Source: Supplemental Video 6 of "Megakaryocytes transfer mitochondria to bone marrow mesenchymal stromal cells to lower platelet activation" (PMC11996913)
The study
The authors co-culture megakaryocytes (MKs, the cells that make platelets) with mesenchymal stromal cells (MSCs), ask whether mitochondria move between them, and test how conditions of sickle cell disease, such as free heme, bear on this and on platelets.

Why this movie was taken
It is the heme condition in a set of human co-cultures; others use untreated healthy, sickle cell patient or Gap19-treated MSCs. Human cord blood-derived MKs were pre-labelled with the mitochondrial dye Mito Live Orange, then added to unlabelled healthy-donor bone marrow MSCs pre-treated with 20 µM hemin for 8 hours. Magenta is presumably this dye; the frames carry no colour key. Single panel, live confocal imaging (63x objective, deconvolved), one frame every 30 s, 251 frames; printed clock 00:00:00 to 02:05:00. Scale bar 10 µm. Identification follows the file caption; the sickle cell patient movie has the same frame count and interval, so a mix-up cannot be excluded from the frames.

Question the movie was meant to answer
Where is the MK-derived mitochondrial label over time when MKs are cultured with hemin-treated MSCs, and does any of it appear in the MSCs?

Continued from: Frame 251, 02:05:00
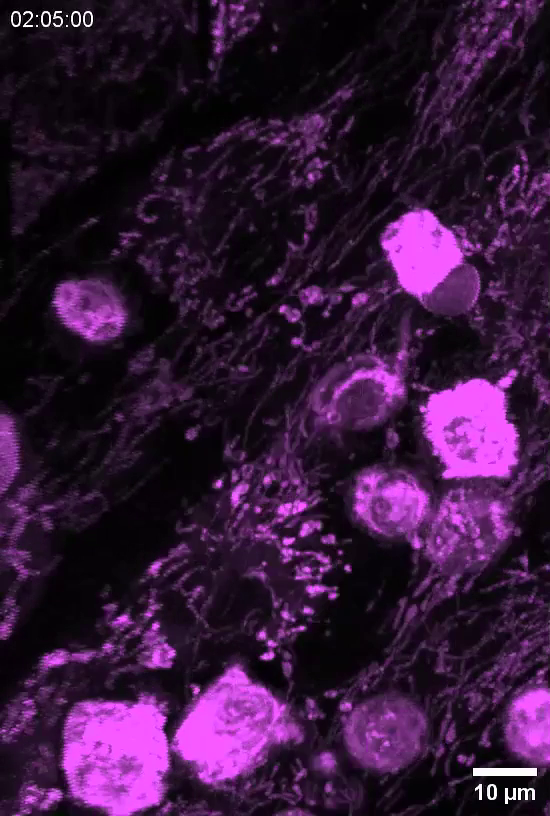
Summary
Megakaryocytes settle onto marrow stroma, adhere and remodel their surface and mitochondria, while MSCs continually reshape their own mitochondrial networks. At 00:00:00 Mito Live Orange was evident only in rounded cells, presumably megakaryocytes. These spread, blebbed and packed together; two stretched into spindles (about 00:33:30 and 00:44:00), then shortened again. In the smaller paired cell, label gathered into an arc around a nucleus-like void, clearest after 01:45:00. Two small, loosely held cells suddenly gave way to fragment-like spheres (01:21:30 and 01:45:30). No convincing proplatelets formed.

Stromal label rose gradually from the first minutes, was plain by about 00:10:30, resolved into mitochondria-like threads by 00:33:30 and levelled off after about 01:15:00. Focus may have contributed, but a real gain is likely, since side views of the untreated co-culture show the basal layer brightening at a constant depth. In one MSC these threads formed networks, broke into rods and rings by 01:23:30, rebuilt by 01:41:00 and fragmented again by 01:52:30, as expected of repeated fission and fusion. By 02:05:00 the upper megakaryocyte bore a probable large bleb.

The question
The movie answers this partly. The label stays strongest in megakaryocytes, and mitochondria-like label does appear in stromal-shaped cells, faintly at 00:22:00, clearly at 01:01:30 and 01:34:30, and widely at 02:05:00. Its source is not shown. The closest event is a rod that pulled away from a megakaryocyte's edge and was met by MSC threads (01:16:30-01:21:00), but an MSC thread had ended at that spot just before. Gradual, field-wide labelling, including stroma far from megakaryocytes, fits leaked dye staining the MSCs' own mitochondria. In other cells MitoTracker dyes pass to neighbours without mitochondria, even through conditioned medium (PMC13030966). Mito Live Orange was not tested there, and real transfer, here or before imaging, remains possible.

No effect can be assigned to hemin: similar stromal labelling develops in the untreated movie. The condition itself is also uncertain, because the file labelled Gap19 shows the same cells at the same times. That file's frame count disagrees with its own caption, so it is probably the misplaced one, but this cannot be settled here. Its scale bar would make all sizes given here about a sixth smaller.

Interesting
First, an MSC thread returned to one megakaryocyte between about 00:47:30 and 01:45:00, twice leaving a rod at the contact that moved back toward the MSC. MSC threads were already pointing there before that megakaryocyte settled at 00:43:00, so this could be a stable MSC process that mitochondria enter and leave. The recurrence is fairly sure, the adhesion a guess. Membrane and actin labels, with a genetically encoded mitochondrial tag in the megakaryocytes, would test contact and transfer.

Second, the MSC network fragmented and partly rebuilt within tens of minutes, perhaps reflecting reversible mitochondrial stress. The shape changes are clear, though focus may exaggerate them; the cause is unknown. Short rods also become common late in the sickle cell patient movie, so hemin pre-treatment may not be needed. Low-light controls, a membrane-potential dye and DRP1 inhibition could separate heme, light and normal turnover.

Third, the upper megakaryocyte's smooth dome, about 8 µm wide, appeared between 01:59:00 and 02:01:00 on a flank that had dimmed minutes earlier. It may be a bleb that excludes mitochondria, through cortical detachment or injury. I am moderately sure, since a displaced nucleus or attached dim cell could look alike. The overlapping file shows a similar dim, rounded area on a second megakaryocyte outside this view. Membrane, DNA and actin imaging, a viability dye and myosin inhibition would test this.

